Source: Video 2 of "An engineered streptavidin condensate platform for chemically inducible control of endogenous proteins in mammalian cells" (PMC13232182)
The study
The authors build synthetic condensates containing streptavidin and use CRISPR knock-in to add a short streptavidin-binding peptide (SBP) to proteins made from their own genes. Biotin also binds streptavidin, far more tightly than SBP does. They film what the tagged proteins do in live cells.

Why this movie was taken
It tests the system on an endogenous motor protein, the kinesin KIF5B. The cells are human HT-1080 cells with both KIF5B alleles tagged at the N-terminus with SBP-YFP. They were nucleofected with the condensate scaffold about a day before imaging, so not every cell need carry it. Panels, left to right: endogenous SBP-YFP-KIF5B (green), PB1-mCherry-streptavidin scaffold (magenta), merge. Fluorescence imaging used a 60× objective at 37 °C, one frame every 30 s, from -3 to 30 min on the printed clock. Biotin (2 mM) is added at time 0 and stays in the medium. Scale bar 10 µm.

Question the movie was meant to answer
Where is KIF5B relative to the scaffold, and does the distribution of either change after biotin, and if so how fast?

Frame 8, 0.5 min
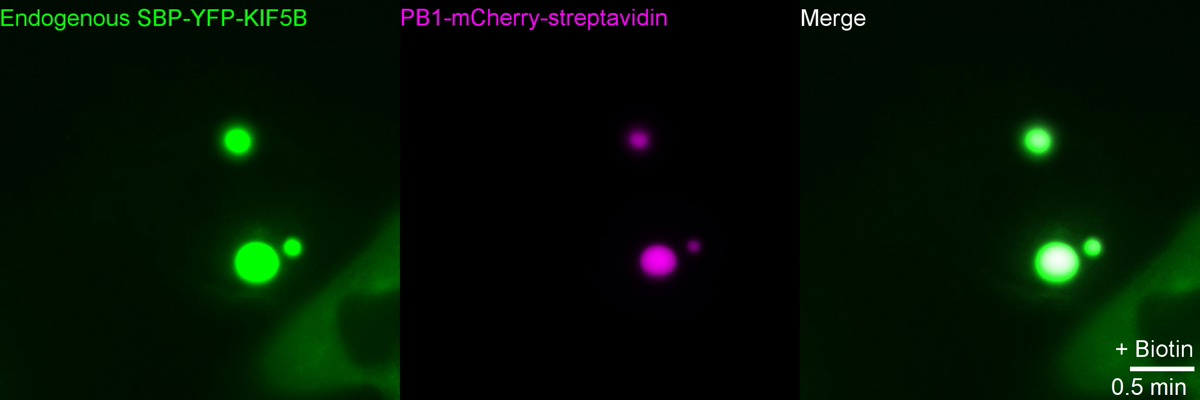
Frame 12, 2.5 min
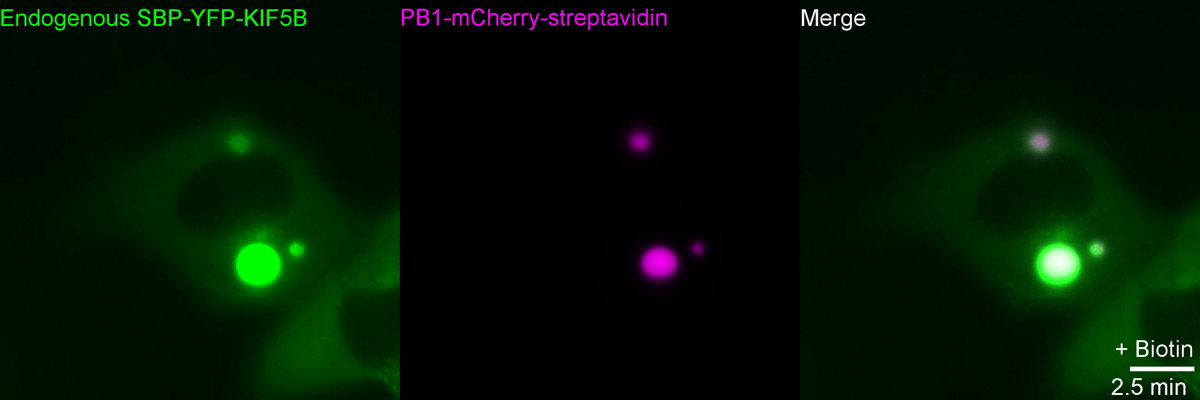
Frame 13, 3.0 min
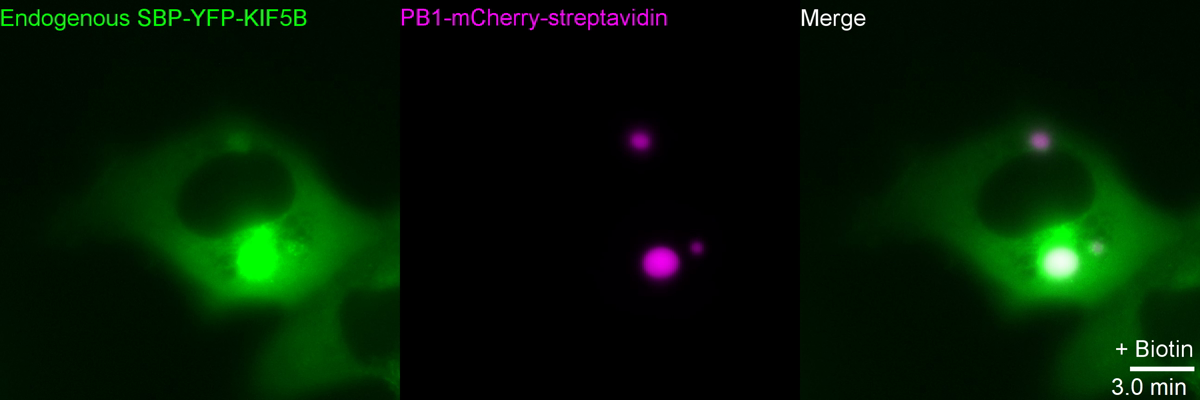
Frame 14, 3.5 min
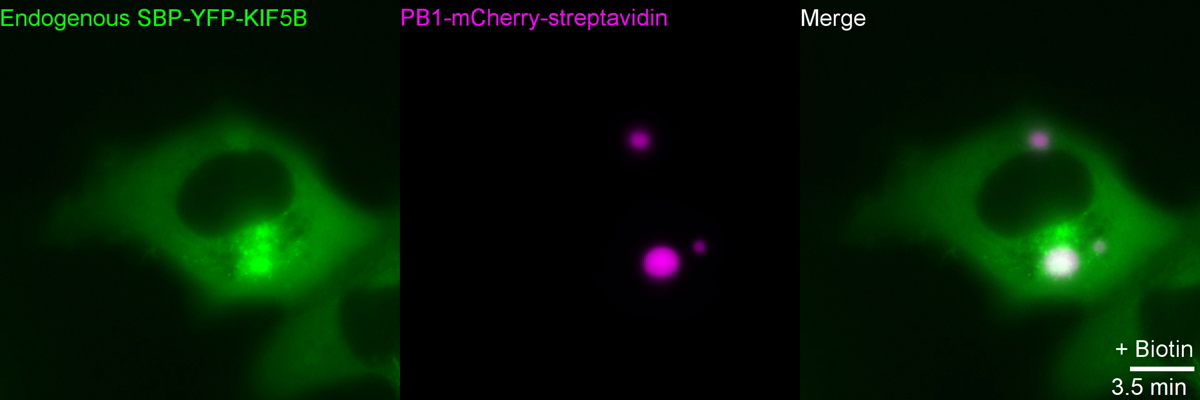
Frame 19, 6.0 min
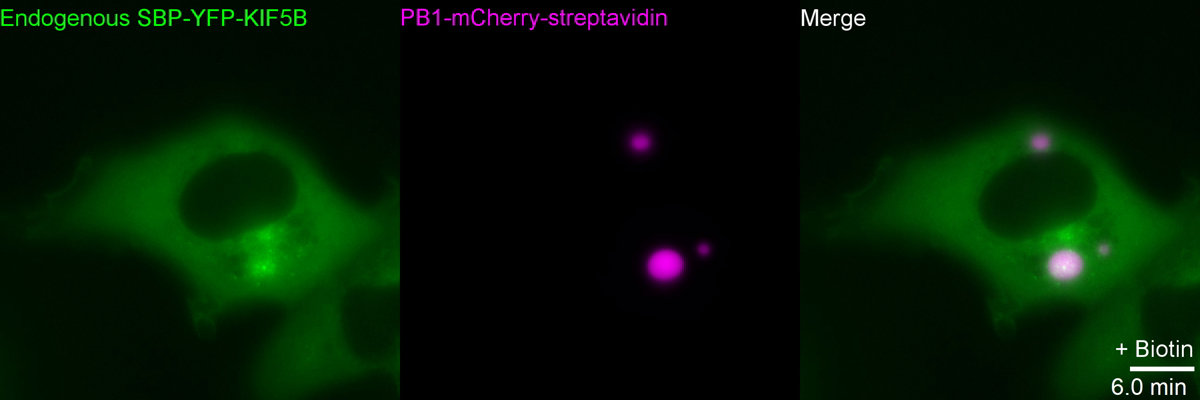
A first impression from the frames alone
Freed kinesin-1 first concentrates in clumps beside the nucleus, at a site already faintly marked during capture. Seen: a faint YFP wisp lies on the nucleus-facing side of the largest condensate before biotin. It brightens at 2.5 min, becomes an intense one-sided zone at 3.0 min and resolves into clumps and puncta at 3.5 min. These thin out while soluble motor stays abundant. Simple diffusion from a sphere should not favour one side so strongly or leave clumps. Known: kinesin-1 is a plus-end motor that carries Golgi-derived RAB6 vesicles in other cells. Inference: cargo may have accumulated at the Golgi or centrosome while the motor was held, then loaded motor in a burst and dispersed. Alternatively, captured motor held membranes or microtubules against the condensate and the site was simply first in the release path.

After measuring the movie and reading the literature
Freed kinesin-1 fills a spot beside the nucleus
In the one cell filmed, a trapped motor protein, once let go, briefly over-fills and then keeps occupying a spot beside the nucleus; one neighbouring cell that never trapped the motor has a similar though weaker spot, so this may simply be the motor's usual place, but no marker was present to identify it.

Kinesin-1 (KIF5B) carries Golgi-derived vesicles outward. Here nearly all of it is held in condensates until biotin frees it. The first reader saw freed motor gather on the nuclear side of the largest condensate and proposed that cargo had queued there. No organelle marker, drug or mutant is available in this cell, so what follows concerns where the motor goes, not why.

In this one host cell the gathering is real. The nucleus-facing sector reaches 231 grey levels at 3.0 min and 207 at 3.5 min, against about 150 and 100 opposite; the zone lies outside the scaffold outline and its clumps keep their pattern between frames (0.81-0.95). A faint wisp marks the area before biotin, but its fine pattern does not match the later clumps better than shifted controls. Saturation blurs the 3.0 min peak.

The zone does not simply disperse. Relative to brighter cytoplasm it falls from 3.2 to about 2 by 7-10 min and holds near 1.8; later dimming is mostly whole-cell signal loss. The one neighbour, with no visible scaffold, has a patch against its own nucleus before biotin: 1.8-1.9 times median cytoplasm, but only 1.4-1.5 times the 75th percentile. It resembles the host zone without equalling it, and is cut by the frame edge. The likeliest reading is that the motor refills a pool it also occupies without condensates.

The controls help only partly. SBP-YFP release is also one-sided, but evens out, whereas the KIF5B imbalance lasts to at least 19.5 min. Dynein also shows a lasting imbalance, although its ring crosses the cell edge. In the one RAB6A movie, freed KIF5B loads onto RAB6A puncta (0.57-0.64), but its enrichment over the Golgi-like area is higher before release than just after, because of condensate glare; that movie neither shows a burst nor proves refilling.

The overshoot at 3-7 min could be queued cargo. It could also be the adjacent condensate, still losing signal while far cytoplasm fills until about 5 min. I favour the second, without a test that separates them.

Fig. 2f pictures the zone without comment, the plots average over it, and the text reports the RAB6A loading. PMC6642134 states that endogenous Kif5b in HeLa is mainly at the Golgi. Left as new is the time course in one cell: mostly ordinary, and a caution that 'cytoplasmic release' may include a bound pool.

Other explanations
1. Backlog burst (cargo piled up during capture, loads excess motor, disperses): about 20%. For: patch/cytoplasm falls 3.24 to about 2 by 7-10 min while the 75th percentile is nearly flat to 6 min, and the host stays above the neighbour; the paper finds peripheral RAB6A vesicles depleted during capture. Against: the adjacent condensate is still losing signal (core 228 to 164 from 3.5 to 6 min); no such burst in 1 of 1 RAB6A movie; enrichment persists.
2. Membranes or microtubules held on the condensate by captured motor: about 10%. For: wisp and dots before biotin; clumps over the footprint. Against: 1 of 1 condensate-free neighbour has a patch; wisp pattern does not beat the null.
3. Geometry, cell thickness and glare alone: about 10%. For: one-sided SBP-YFP and dynein transients, saturation. Against: stable puncta and pattern beyond 15 min. It may still supply much of the 3.0-3.5 min excess.
4. Motor retained in scaffold: rejected for the zone, which is outside the mCherry outline. It may explain the footprint signal: core/ring is 1.6-1.7 at the largest and upper condensates late, against 0.7-0.8 for SBP-YFP.

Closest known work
Nearest: PMC6642134 (opened), which states that in HeLa cells endogenous Kif5b is 'mainly observed at the Golgi', dependent on Dopey1-Mon2. Same: steady KIF5B enrichment in a Golgi region. Differs: fixed HeLa cells, with a Golgi identification that we lack. Left as new: only the time course of refilling and the 3-10 min overshoot, in 1 cell.
PMC7710357 (opened): KIF5B is a main driver of RAB6 vesicles from the Golgi. Differs: no timed release, no perinuclear overshoot.
PMC13232182 (source, opened): RAB6A loading after release; zone pictured, not discussed.
PMC13692045 (opened): biotin-operated trap and release; no KIF5B refilling in passages read.
PMC8353518, PMC12234719 (listings only): inducible motor-cargo coupling; light-operated storage condensates.
PMC5665954 (listing only): RAB6 exit at Golgi hotspots via KIF20A and myosin.
No paper on a timed KIF5B overshoot appeared in the seven searches.

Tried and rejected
Wisp-to-clump pattern match: NaN at first, then 0.57-0.63, not above the shifted null. West-side halo subtraction gave negative averages before biotin, so the angular profile was used. Media-4 Golgi enrichment of 1.2-1.4 withdrawn as support: with fixed pixels it is higher before release than just after. Texture contrast as evidence for clumps withdrawn: the upper condensate and dynein give similar values. Full convergence of host and neighbour not shown. Noise as source of clumps rejected. Gross focus or position change rejected for frames 8-19 (scaffold size and brightness steady). Condensate-bound motor as the zone rejected.

